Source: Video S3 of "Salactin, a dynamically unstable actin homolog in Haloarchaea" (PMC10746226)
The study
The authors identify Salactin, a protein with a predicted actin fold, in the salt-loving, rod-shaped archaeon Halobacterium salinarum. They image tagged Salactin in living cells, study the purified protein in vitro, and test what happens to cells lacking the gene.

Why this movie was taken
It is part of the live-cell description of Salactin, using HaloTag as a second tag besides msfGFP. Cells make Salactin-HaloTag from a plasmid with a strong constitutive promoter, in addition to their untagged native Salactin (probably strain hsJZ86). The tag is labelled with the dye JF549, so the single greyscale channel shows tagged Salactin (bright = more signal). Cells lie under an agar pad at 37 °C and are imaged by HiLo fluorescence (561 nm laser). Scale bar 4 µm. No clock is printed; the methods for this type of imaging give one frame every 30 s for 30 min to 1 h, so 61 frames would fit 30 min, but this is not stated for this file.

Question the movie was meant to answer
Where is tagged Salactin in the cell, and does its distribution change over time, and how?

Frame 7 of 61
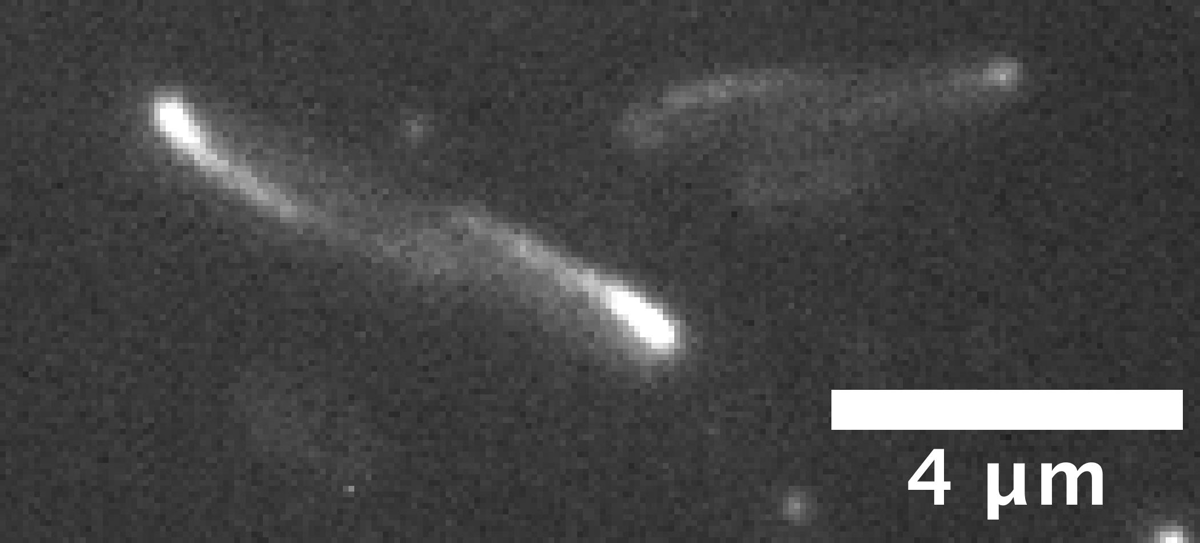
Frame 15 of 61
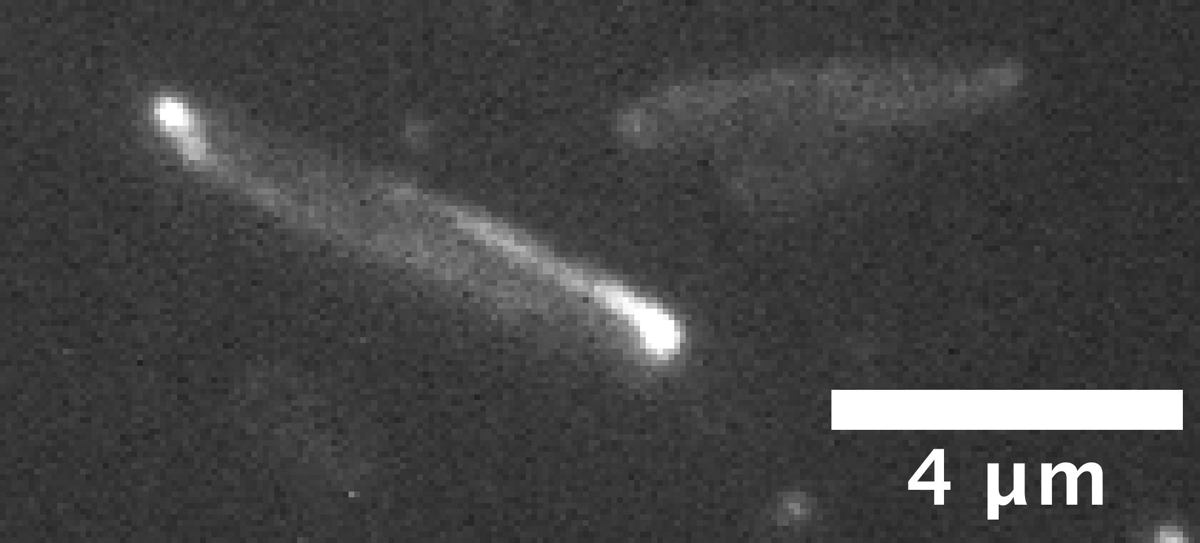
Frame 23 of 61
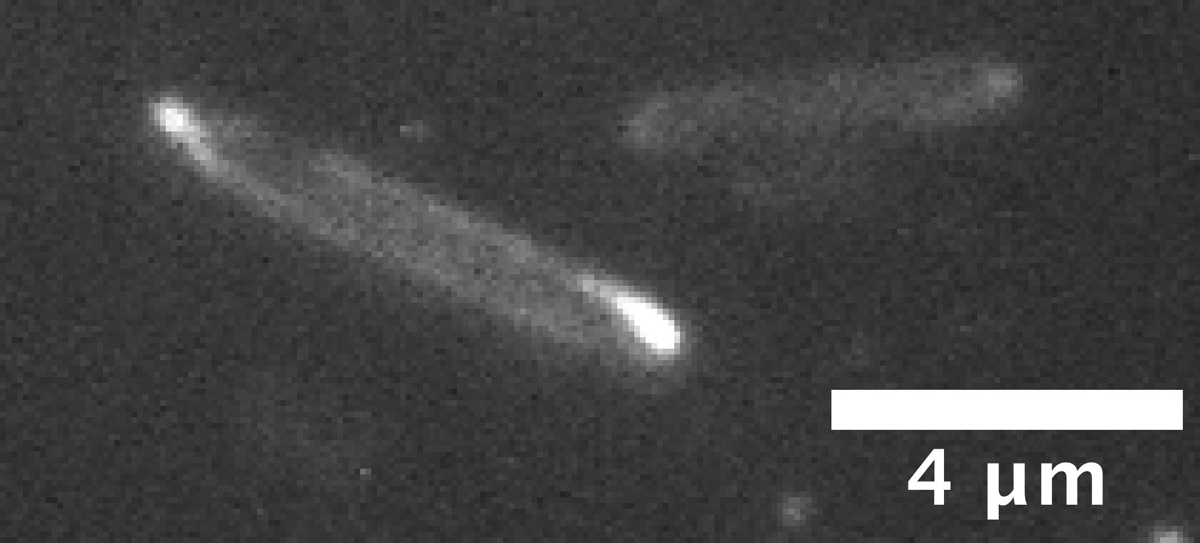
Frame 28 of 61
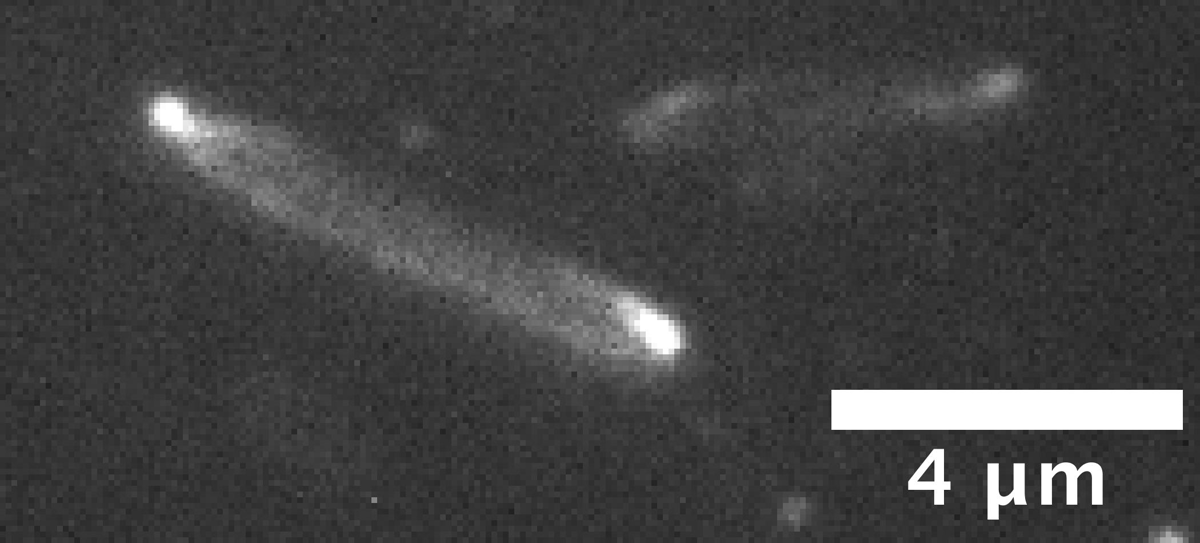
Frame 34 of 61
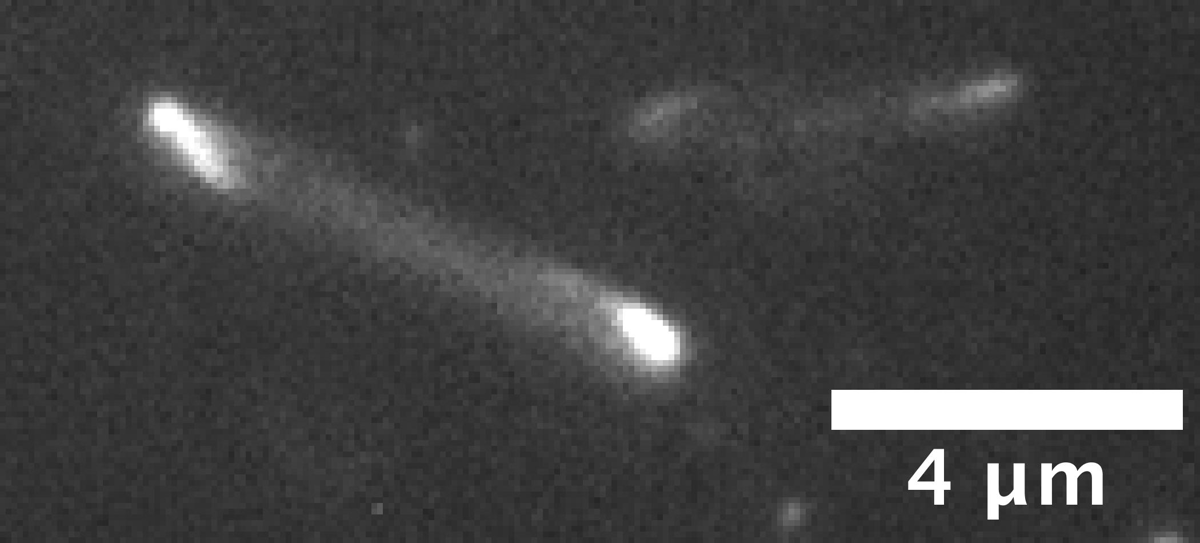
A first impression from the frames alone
Salactin filaments extend slowly from the poles toward midcell, then are lost in one frame: dynamic instability in an archaeal actin homolog. Seen: extension lasts many frames (about 0.06-0.12 µm per frame over 5-27, 28-50 and 43-55). Losses of about 2 to 5 µm take one frame interval (21-22, 27-28, 50-51, 55-56), and growth resumes afterwards. Established: ParM and microtubules show dynamic instability, whereas many actins treadmill or form stable cables. Inference: nucleotide hydrolysis behind a stabilising cap would explain the asymmetry. Severing or detachment is not excluded, and the 30 s interval is assumed.

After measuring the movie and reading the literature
Salactin's slow growth and sudden collapse: already reported
In one cell of this salt-loving archaeon, filaments of the actin relative Salactin creep out from the cell ends over many minutes and then partly vanish within a single 30-second frame; this is real, but it is the headline result of the paper the movie comes from.

Salactin is an actin relative in the rod-shaped archaeon Halobacterium salinarum. The first reader saw its filaments grow slowly from both poles, then vanish in one frame, and proposed dynamic instability: slow growth switching at random to rapid collapse.

The observation holds, in the one cell measured. I straightened the long cell and made separate kymographs for its upper edge, axis and lower edge. They show slanted growth edges ended by horizontal cuts. The clearest edges advance 93-129 nm per frame, or 3.1-4.3 nm/s at the 30 s interval stated in the supplement. All four losses named by the reader are the largest one-frame drop in their own region. Of seven candidate losses tested, six pass and one (9-10) does not; 33-34 may take two intervals. Focus jumps are unlikely: the losses strike one edge at a time, and the faint neighbouring cell does not dim in step, though that is a weak control. A correction: losses are partial. A polar stub or a thinner filament survives, which fits a bundle of several filaments.

One-frame loss recurs in three of five other movies, one cell each. A fourth shows growth and loss but was sampled too sparsely to time it. The sole-copy GFP movie showed none in the frames viewed. The low-phosphate movie, taken every 5 s, is the sharper test: after growing at about 5 nm/s, a filament of about 3.1 µm collapses to 0.8 µm, its shaft signal intact in frame 101 and gone in 102.

None of this is new. It is the title result of the source paper, which plots triangular kymographs, reports 3.88 nm/s growth, 2.02 µm and 449 s at catastrophe, and says all collapses took one frame. It cites this very video. Its HaloTag rates peak near 3 nm/s, close to mine. The mechanism, a nucleotide cap, is untested here and only inferred: purified filaments did not show the behaviour. A second haloarchaeal actin, volactin, was later reported with similar growth and fast loss.

One side detail is left over. In the low-phosphate movie, the part of one filament next to the pole disappears first, and a distal fragment persists for about 55 s while its front shifts toward midcell. Figure S11 shows the spot without comment in its legend. This is one event in one cell, and filaments of unequal attachment in a bundle would look the same. I score the handed finding as real, correctly interpreted, and already published in the source.

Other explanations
1. Focus loss or stage motion (about 2%). For: single plane, no z-stack. Against: the losses affect one edge at a time while the other edge and the poles stay visible. The neighbouring dim cell does not fall in step: box mean changes -0.3, +1.2, -0.6 and +0.7 at the four losses, within its usual scatter, but this is a weak control because the cell is faint and itself dynamic.
2. Bleaching or display scaling (<1%). Against: signal grows again; smooth background.
3. Severing or detachment as a contributor (about 15%; can act together with catastrophe). For: one S6 event, frames 30-31. Against in S3: 0 clearly drifting fragments resolved; at 30 s they could be missed.
4. Whole filament loss from a bundle (likely how partial losses look; compatible with dynamic instability). For: S6 frames 78-79, shaft 150 -> 79 while the tip stays at 2.5-2.6 µm; 1 event. The paper already infers several filaments per bundle.
5. Treadmilling alone (about 2%). Against: abrupt losses; stationary speckles (paper).

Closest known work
PMC10746226 (source, opened): the same finding in the same video, plus 50 kymographs and biochemistry. Nothing in the handed finding is left as new.
PMC10869688 (opened at passages): volactin, an actin homolog of Haloferax volcanii, elongates and depolymerizes fast in vivo; its authors call this similar to Salactin, but its filaments are not anchored at poles and serve cell shape.
PMC4911067 (opened at passages): pSK41 ParM shows no catastrophic disassembly; it states that R1 ParM has dynamic instability and Alp7A both dynamic instability and treadmilling.
PMC5059902 (not opened, title and abstract only): MamK filaments treadmill.

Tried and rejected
Measurements against or not helping:
- 9-10 loss: z=-2.2, rank 5, not accepted. 4-5 is only the second largest drop in its box. 33-34 spreads over two intervals.
- S6 tip tracker gave 1.8 µm at frame 101, which would make the loss two intervals long. Frame 101 shows the whole filament and shaft signal is intact (85), so I treat it as a tracking dropout at a thin stretch. The loss, about 2.3 µm in 5 s, is about 460 nm/s, below the paper's 600 nm/s minimum estimate but itself a lower bound.
- S6 fit for frames 78-101 (0.08 nm/s) is spoiled by outliers; endpoints 2.54 -> 3.11 µm give about 5 nm/s, against 5.4 nm/s for frames 16-63.
- The S6 fragment front is not monotonic (2.71 µm at frame 40, 2.84 at 42).
- Return of subunits to the poles: pole signal rises after 27-28 and 33-34 but not clearly after 50-51 or 55-56, and poles saturate; no claim.
Method errors: first kymograph used the scale text instead of the bar (redone in 15, 22); one out-of-memory script (23); distance axes for S4 and S6 in a check are wrong (only S6 rescaled, 2 µm = 307 px). Growth rates in S1 and S4 not measured.

